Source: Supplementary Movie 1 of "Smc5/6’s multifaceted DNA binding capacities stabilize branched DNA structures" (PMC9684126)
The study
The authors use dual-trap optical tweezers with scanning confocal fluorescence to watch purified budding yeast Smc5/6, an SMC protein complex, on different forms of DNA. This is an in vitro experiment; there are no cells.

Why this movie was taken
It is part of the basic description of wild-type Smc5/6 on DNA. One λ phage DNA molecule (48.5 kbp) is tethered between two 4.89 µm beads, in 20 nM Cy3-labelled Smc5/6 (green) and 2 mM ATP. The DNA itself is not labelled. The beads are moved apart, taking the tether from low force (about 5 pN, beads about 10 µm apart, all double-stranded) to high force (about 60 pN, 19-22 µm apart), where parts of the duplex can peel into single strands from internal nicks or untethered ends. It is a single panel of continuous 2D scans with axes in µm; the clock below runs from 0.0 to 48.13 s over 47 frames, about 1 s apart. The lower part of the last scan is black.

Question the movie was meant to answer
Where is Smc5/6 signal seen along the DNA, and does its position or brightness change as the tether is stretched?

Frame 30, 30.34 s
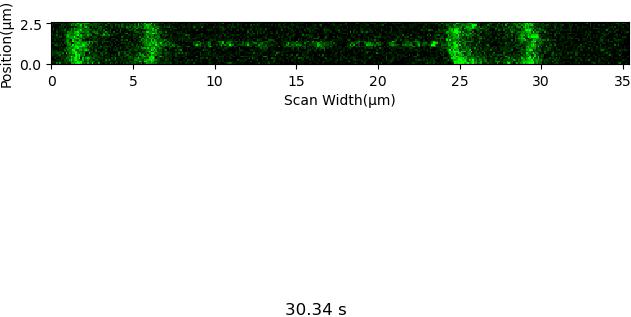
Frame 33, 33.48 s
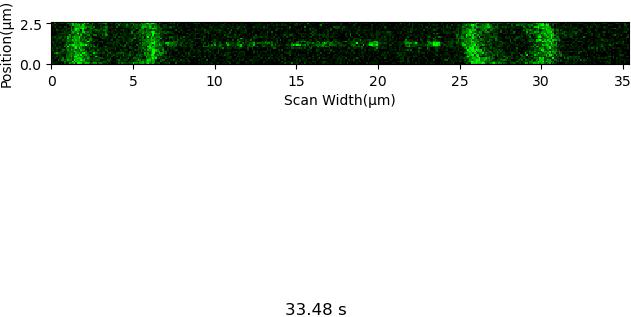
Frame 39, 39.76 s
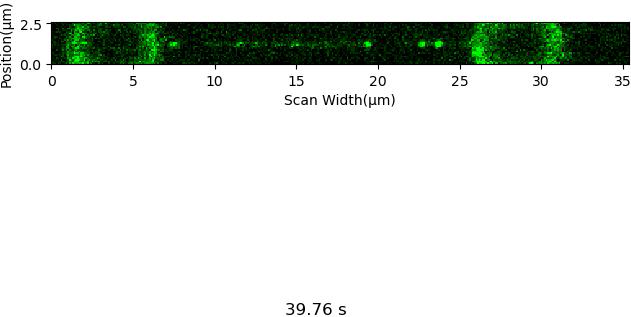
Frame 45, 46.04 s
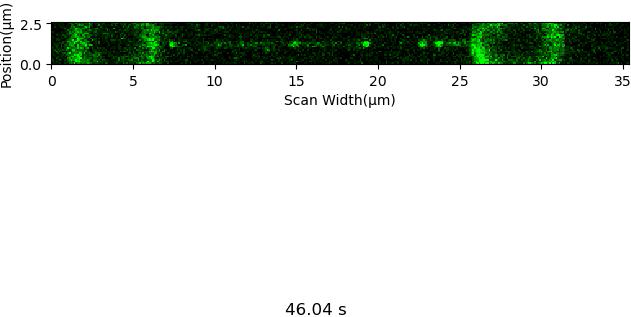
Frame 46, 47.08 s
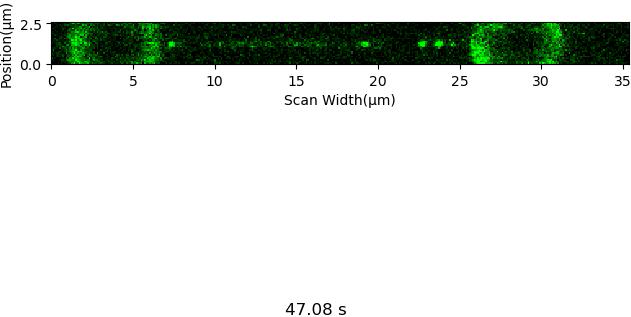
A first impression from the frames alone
Overstretching changes Smc5/6 from a patchy duplex track into a few lasting foci that border dark DNA. Seen: no focus dominates while the beads separate to full contour length. Once the tether lengthens at constant bead displacement, compact foci brighten within a few seconds beside growing dark stretches. They then stay for more than 10 s with 2 mM ATP present, while the rest of the track is faint. Known: overstretching can peel or melt DNA and so create ss-dsDNA junctions. Inference: Smc5/6 prefers, and is held at, junctions, and does not coat the tensioned single strands. Small duplex remnants that kept their protein would look similar, because neither DNA form is labelled.

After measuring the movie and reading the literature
Smc5/6 gathers into spots on overstretched DNA
When one DNA molecule is pulled until its strands can separate, Smc5/6 changes from a patchy coating to four lasting bright spots, at least one beside a newly dark stretch; the authors report this themselves and assign such spots to places where peeled single strands meet double-stranded DNA.

What could not be shown comes first. DNA form is unlabelled here, so none of the four spots can be assigned to a junction from this movie. In the RPA movie only 5 of 14 Smc5/6 peaks lie within 0.35 µm of an RPA edge, against about 3 by chance (p=0.17-0.20). That test is weak, but it does not support a boundary-only reading. No torsionally closed control exists among the movies.

The observation itself holds on this one tether. At low force Smc5/6 is an uneven, shifting coat. As the tether passes its duplex contour length, four compact spots appear at 7.4, 19.3, 22.7 and 23.7 µm and stay to the end. Three exceed anything on the left track in 9 of 9 late frames, the fourth in 6 of 9, and together they hold 45% of the signal on 16% of the length. Only one dark stretch is clearly new: 20.2-22.2 µm falls from about 25 to background. Brightening starts at frames 30-34, before the bead stops at about frame 35. The 19.3 µm spot then moves 0.47 µm with the beads fixed, widening the gap, as a peeling front would. Low-force patches were sometimes as bright, so compactness and persistence are the real change.

Part of the gain may be redistribution. Total signal at the end (538) does not exceed low force (534-597), and the left track dims as the spots grow. In the SSB movie Smc5/6 follows the SSB spots (correlation 0.93, or 0.87 without the brightest) but grows clearly at only 3 of 5.

I therefore favour junctions together with the loose peeled strand (0.8 for three spots, 0.6 for the one at the stationary bead), mostly on the paper's larger data. It shows the same experiment in Fig. 1c-d, RPA mapping in 1e and junction enrichment in 1f, stable binding without build-up at a defined low-force fork in 10 of 22 tethers, and long lifetimes after a wash. The first reader's claim that tensioned single strands are not coated is too strong: Supp. Figs. 5a and 6a show visible Smc5/6 there without RPA. Tanasie et al. (PMC9756111) independently find junction enrichment, with 65 of 142 complexes on ssDNA.

Verdict: real, largely correctly read, and the central published result. Nothing new remains.

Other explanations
1. Redistribution: protein swept from duplex or other DNA rather than newly recruited; 0.3 as a substantial contribution. For: total tether signal is 597±96 and 534±65 at low force (frames 10-19), 442±34 at frames 24-28, 538±23 at the end, so the end does not exceed low force; the left track falls 29 to 22 while the four foci gain about 185 units and the total about 96. Against as sole cause: total rises from frames 24-28 to the end, and 3 of 5 SSB-movie spots grow with almost no signal on intervening DNA.
2. Small duplex remnants that kept their protein; 0.12 as main cause. For: B may continue a low-force patch; C and D are 1 µm apart; at least three RPA-movie foci (17.9, 20.5, 22.7 µm) have RPA on both sides. Against: B moves with the beads fixed, A and B brighten, and SSB-movie foci form where no patch was seen.
3. Stuck aggregate; <0.02. Four foci appear around the transition, 0.43-0.55 µm wide. The obvious aggregate (frames 22-23) is brief and off axis.
4. Bleaching making the rest look faint; <0.05. Density is steady from frame 25 on (29-32 per µm), though total did drop before that.

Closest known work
Nearest: PMC9684126, the source (opened): same finding, quantified; nothing left as new.
Nearest independent: PMC9756111, Tanasie et al., Cell Reports 2022 (opened). Same: yeast Smc5/6 on force-melted λ DNA, enriched at junctions and static on ssDNA. Differs: 65 of 142 complexes on ssDNA, 49 on dsDNA, 28 on junctions, so ssDNA itself is also enriched.
PMC5290277 and PMC10191858: abstract openings only, hinge-DNA association and loading; not opened.

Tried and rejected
Boundary test in the RPA movie: not above chance (5 of 14, p=0.17-0.20; strong peaks 3 of 8, p=0.24-0.27), so my earlier use of two clean edges (13.75 and 16.1 µm) as support is only illustrative. An RPA-step score was also weak: 31% of random positions pass. My earlier '2.5-3 fold for all four' is withdrawn: D's early window lay on the moving bead. The earlier '20% rise in total' is narrowed: the end does not exceed low force. 'Smc5/6 rises as SSB fades' holds at 2 of 5 spots clearly (9.65, 23.37 µm). Bead tracking failed at frames 22-23 and 47; 22-23 were interpolated by hand and 47 was left out of late means. In fractional coordinates many dim lanes stretch roughly with the tether and so are not new.

